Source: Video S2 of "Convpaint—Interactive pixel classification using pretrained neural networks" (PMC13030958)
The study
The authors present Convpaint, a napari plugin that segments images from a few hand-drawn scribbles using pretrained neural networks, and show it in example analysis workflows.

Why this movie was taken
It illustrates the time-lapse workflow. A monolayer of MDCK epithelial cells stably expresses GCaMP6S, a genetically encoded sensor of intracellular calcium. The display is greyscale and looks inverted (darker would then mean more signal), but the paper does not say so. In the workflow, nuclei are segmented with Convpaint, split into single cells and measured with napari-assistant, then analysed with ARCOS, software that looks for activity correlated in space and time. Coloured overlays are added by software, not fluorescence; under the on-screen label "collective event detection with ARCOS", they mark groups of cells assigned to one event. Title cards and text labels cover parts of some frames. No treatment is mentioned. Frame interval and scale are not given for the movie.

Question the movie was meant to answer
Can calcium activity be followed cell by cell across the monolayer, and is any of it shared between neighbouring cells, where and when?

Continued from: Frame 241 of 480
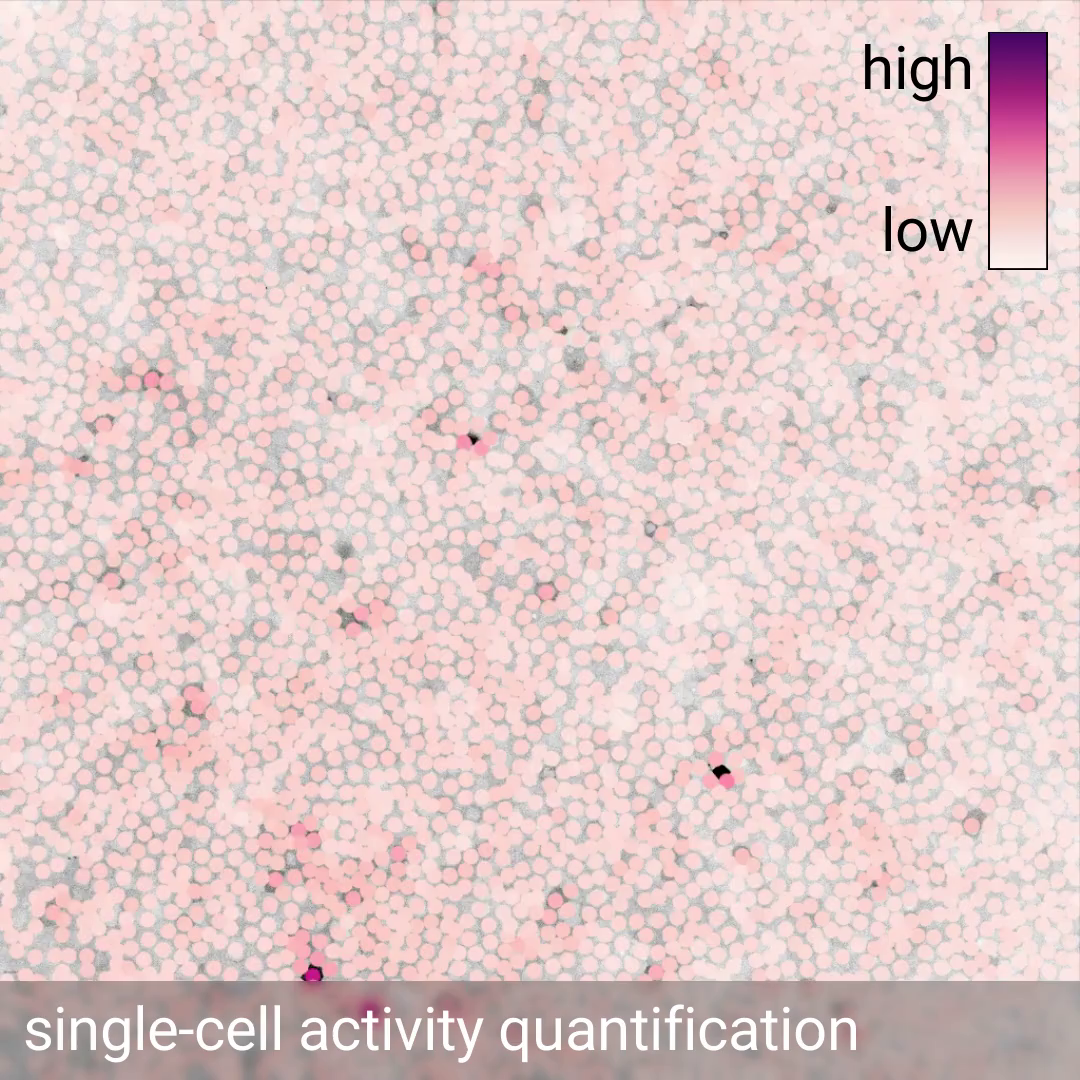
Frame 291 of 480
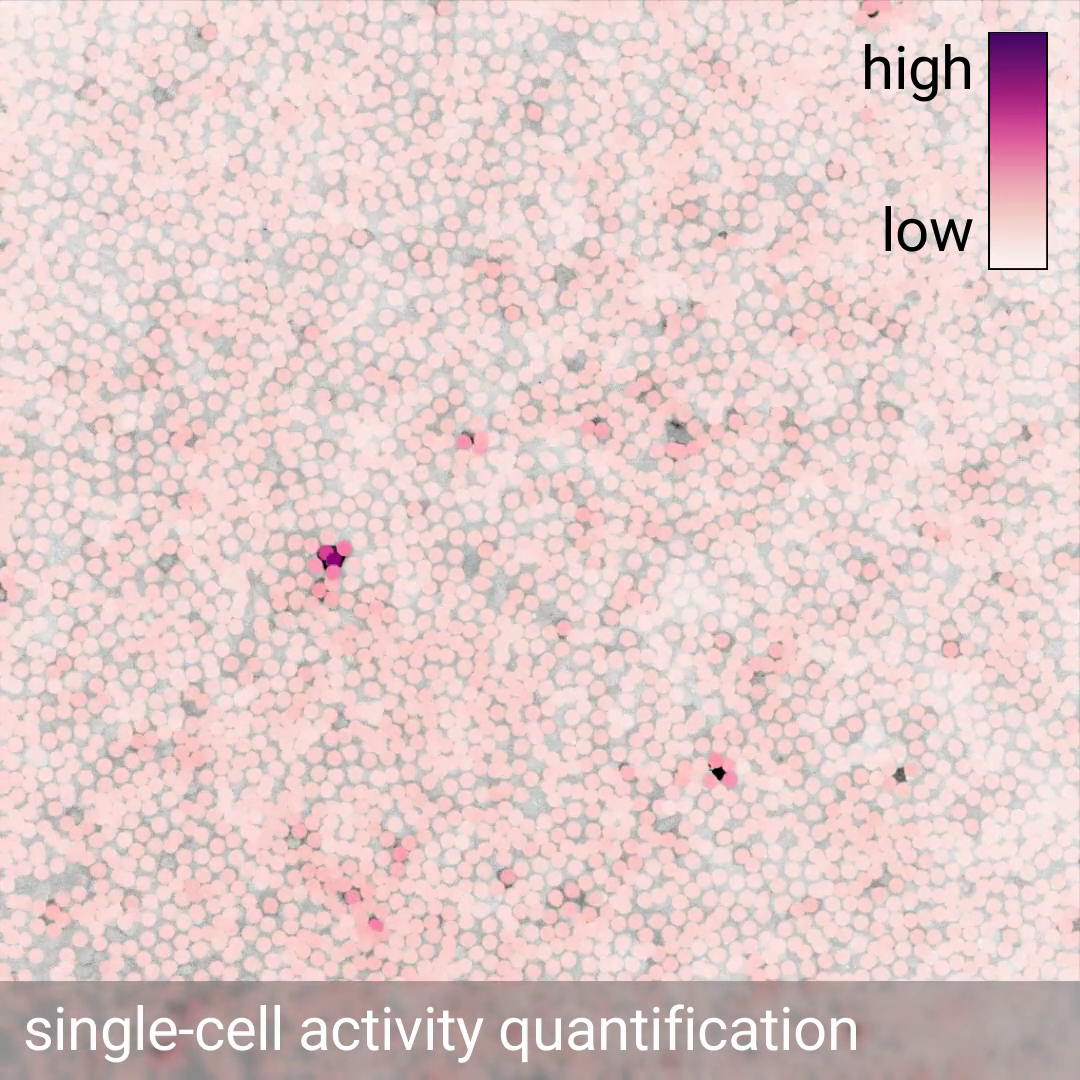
The sheet again fires and clears its first round wave, then a second, smaller round wave, and now the adjoining pair is strongly raised ahead of the large wave. The per-cell scores show both waves growing outward from a few top-scoring cells and nearly uniform inside at their height: most responders score near the top, with intermediate values mainly at the rim. That fits calcium release that amplifies itself once triggered, weakening at the edge, though saturation of the sensor or display could also flatten the interior. The pale island scores low amid the first wave.

The likely triggers are poorly measured. The compact cell left in the first wave's middle carries no marker of its own once its neighbours reset, fading from black to grey while adjacent scores fall; the darkest cells of the second wave also lack markers. Scores therefore follow responders better than sources.

Several cells touching the pair score moderately, but in the raw data most are still at rest at this step, so the pair's signal is probably spilling into them. The pair itself was at baseline until now. A diffuse grey, unmarked spot has lain against it since the recording began, perhaps a sensor-rich or dying cell, or debris above the layer.

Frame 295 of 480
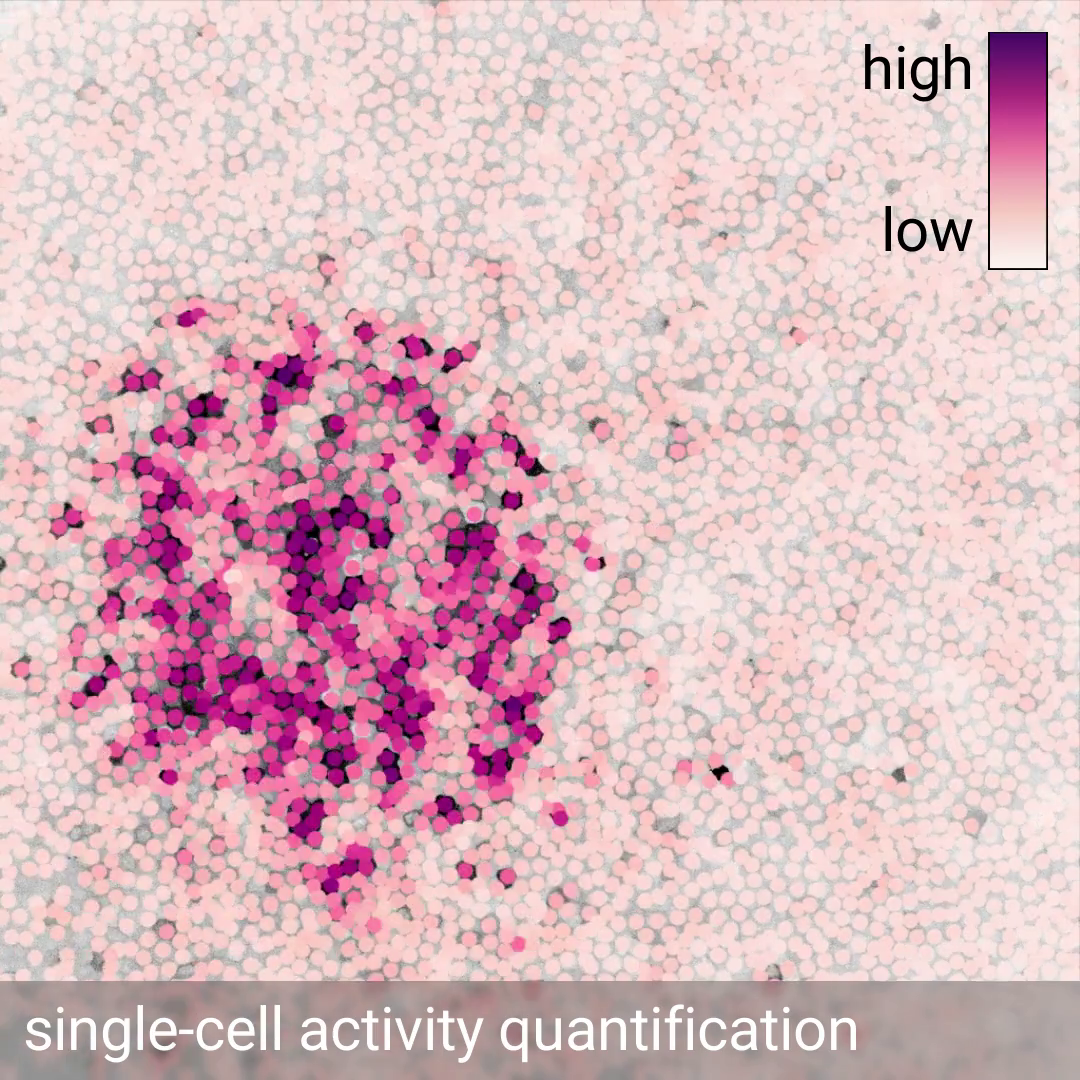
The monolayer launches the large wave from the adjoining pair, then begins to reset from the inside. The scores show an almost switch-like first phase: nearly every cell in the early patch scores near the top, with a thin band of intermediate cells at its rim. Self-amplifying IP3-driven release would do this, though saturated signal could hide differences. As the front slows, recruitment breaks into strong single cells and small groups among low-scoring neighbours, most clearly on the lower side, as expected when a diluted signal meets cells of unequal sensitivity.

The pair and a few cells beside it dim while nearly everything around them is still maximal. Cells between core and rim drop next, leaving a strong core that partly encircles a dimmer spot of large, pale cells beside the pair. The dim spot is not the source: in the raw data the pair is already darkening again by this step. Prolonged signal near the origin therefore includes a second rise in the source as well as its close neighbours.

Adjacent responders now span high to low scores, so recovery is set partly cell by cell, probably by pump activity and ER refilling.

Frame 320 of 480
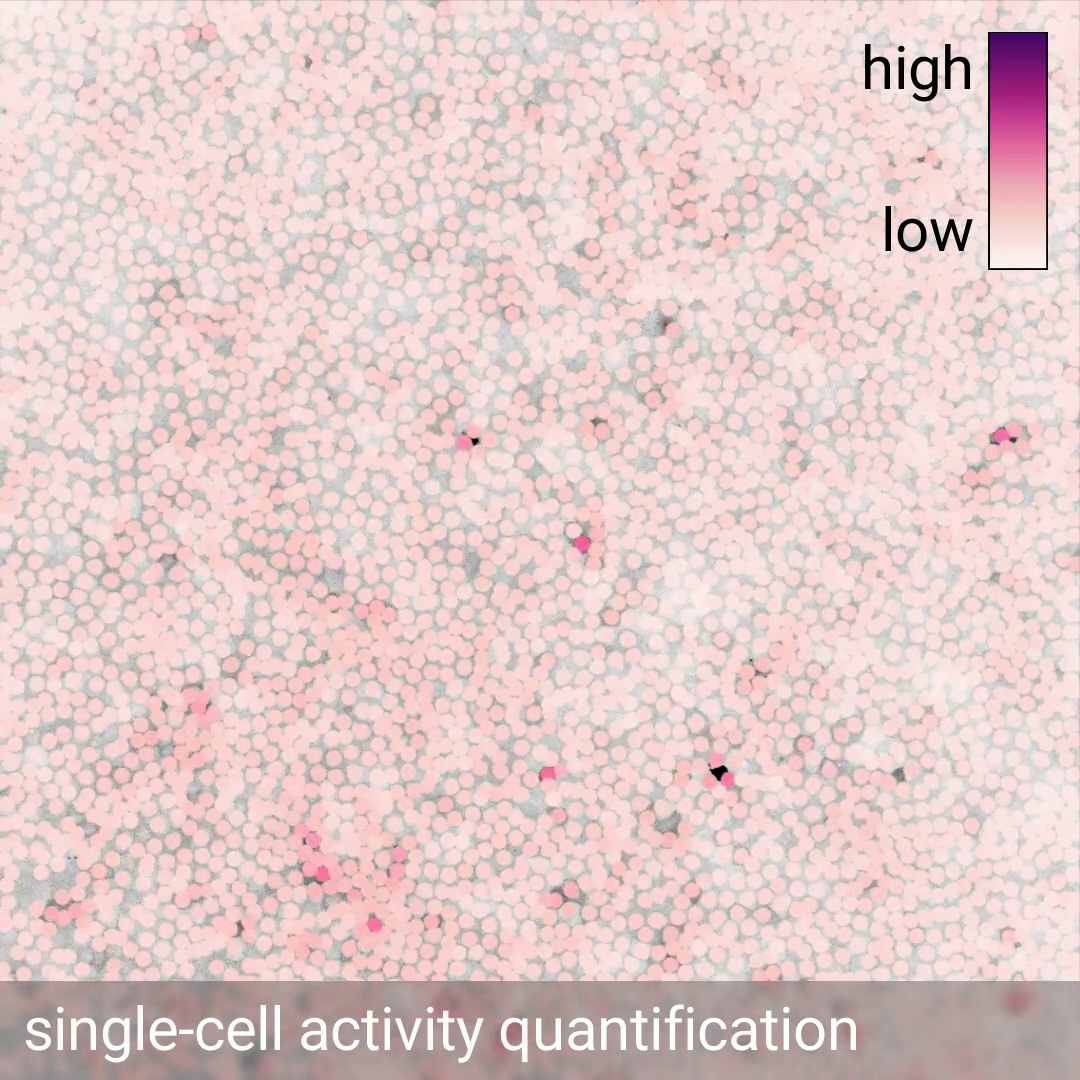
The monolayer clears the large wave and returns to rest, with recovery slowest near the origin. Nearly all outer responders drop to low scores in the first part of the interval, and a loose group at the lower edge follows. The core lasts several times longer. The originating pair is back among its highest scores early in the interval, beside a few low-scoring cells, and fades with its neighbours; this matches the source's second peak in the raw data. Lingering IP3 or renewed calcium entry could sustain it. The residue then shifts toward the lower flank, where a single cell briefly scores high, giving some support to renewed firing there.

The dark body on the wave's upper flank reappears unchanged as its neighbours reset. It is one of the two present since the start, so it is not a new response.

Later, a chain of about ten cells beside the other persistent dark body rises and resets. Its reach is too far for signal spillover, though the body need not be the trigger. A raised cell far away persists without starting a wave.

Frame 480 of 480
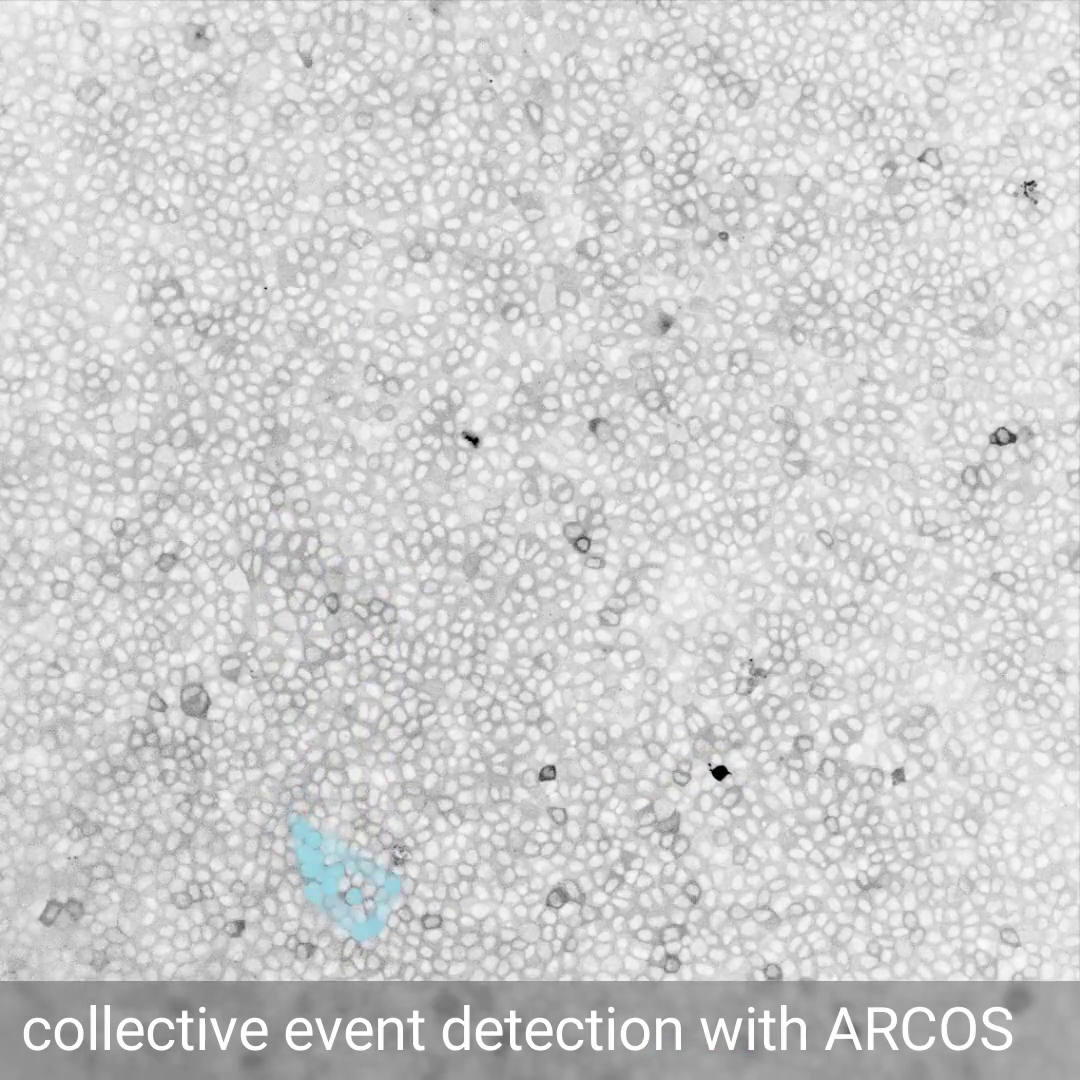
ARCOS now sorts the whole recording, shown twice over, into collective events, and the monolayer ends at rest. In each pass it marks some fifteen groups. One starts in a few cells and grows outward into the first large patch, then shrinks to its compact centre. A second round wave of several dozen cells follows elsewhere, and then the adjoining pair seeds the largest, which covers several hundred cells and breaks up as it clears. The other groups are small and brief, including clusters in the upper part of the sheet, along the lower border and beside a persistent dark body. Shared rises therefore span a wide range of sizes, as expected if the trigger or the coupling varies from place to place.

As the largest event fades, one outline joins the core to a distant patch at the lower border across quiet cells, so a single marked event need not be one continuous relay.

At the end the large wave is gone, and closely packed nuclei fill its territory with no obvious wound-sized gap. The last group lies below the former origin and matches several moderately raised cells; residual IP3 or ATP could link them, or they may spike independently. A fragmented dark body at its edge has been there throughout, so it is probably debris. Strong solitary cells remain ungrouped. Why only some foci spread, and whether extrusion starts them, remains unresolved.

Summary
MDCK cells hold resting calcium low, and GCaMP6S reports rises above that level. The movie replays one 80-frame recording six times: ARCOS groups under title cards (from frame 1), raw (81), nuclear mask (161), per-cell scores (241), and ARCOS groups twice (321, 401). Each pass starts and ends nearly quiet.

Scattered cells rise and fall alone throughout. Against them, three round waves fire. The first starts in about nine cells and spreads over several frames to about 180 (87–93), leaving a compact cell near its middle. The second recruits about 60 cells elsewhere (114–120). Two adjoining cells then jump from baseline (131) and launch the largest: about 200 cells in one step, 400 in the next, and some 600 in all (132–137). Its front slows and breaks up as outer cells reset; the source pair dims, peaks again (138) and recovers with its neighbours, last of all. Clusters of roughly ten to thirty cells also fire briefly (108, 110, 146).

Slowing fits a diluting messenger such as IP3 or ATP, or fading mechanical pull. In other work, a wave starting in a transformed cell promotes its extrusion (PMC12153901); here extrusion was not seen.

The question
The movie answers it largely. Sharing is clear: three round waves recruit neighbours outward from local foci in the raw data (81–160), per-cell scores show them too (241–320), and ARCOS marks them among some fifteen groups per pass (321–480), while strong solitary cells stay ungrouped. Shared activity is therefore brief, local and varied in size, against a background of single-cell rises.

Cell-by-cell tracking is less secure. Nuclei merge at wave rims (171, 212), some source cells have no marker (264, 275), and dark bodies and the strong pair seem to inflate neighbouring scores (241, 291). The display saturates inside the waves, so peak sizes cannot be compared. The first and second waves show their order of recruitment, but the largest is too fast in its first step. No timescale is given. ARCOS joins distant patches as the largest wave fades (470), and the last weak group (480) could be coincident spiking.

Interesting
1. The pair that launches the largest wave fires twice: it dims while outer cells are still high (134), then peaks again (138), and its neighbours also recover last. A source that keeps releasing IP3 or admitting calcium would do this. The second peak is clear; the cause is a guess. Imaging faster while blocking IP3 receptors or calcium entry would separate these.

2. Strong calcium does not guarantee spread. The lower-border cell (81) flickered and faded without a broad wave, but the pair launched one within a step. Coupling or stimulus strength may differ. Confidence is moderate, because few foci were seen. Uncaging graded IP3 in single cells, with gap junctions or ATP receptors blocked, would test this.

3. Two origins have odd bodies beside them. The compact cell at the first wave's centre had no clear nucleus even beforehand (81, 86) and stays dark afterwards (100, 131), so it may be a dying trigger. A diffuse dark spot lay against the pair from the start and is gone after the largest wave (81, 130, 160): perhaps a dying cell above the layer that left, or only debris or a change in signal. Confidence is low for both. Membrane, nuclear and caspase markers imaged in three dimensions would show whether either involves death or extrusion.

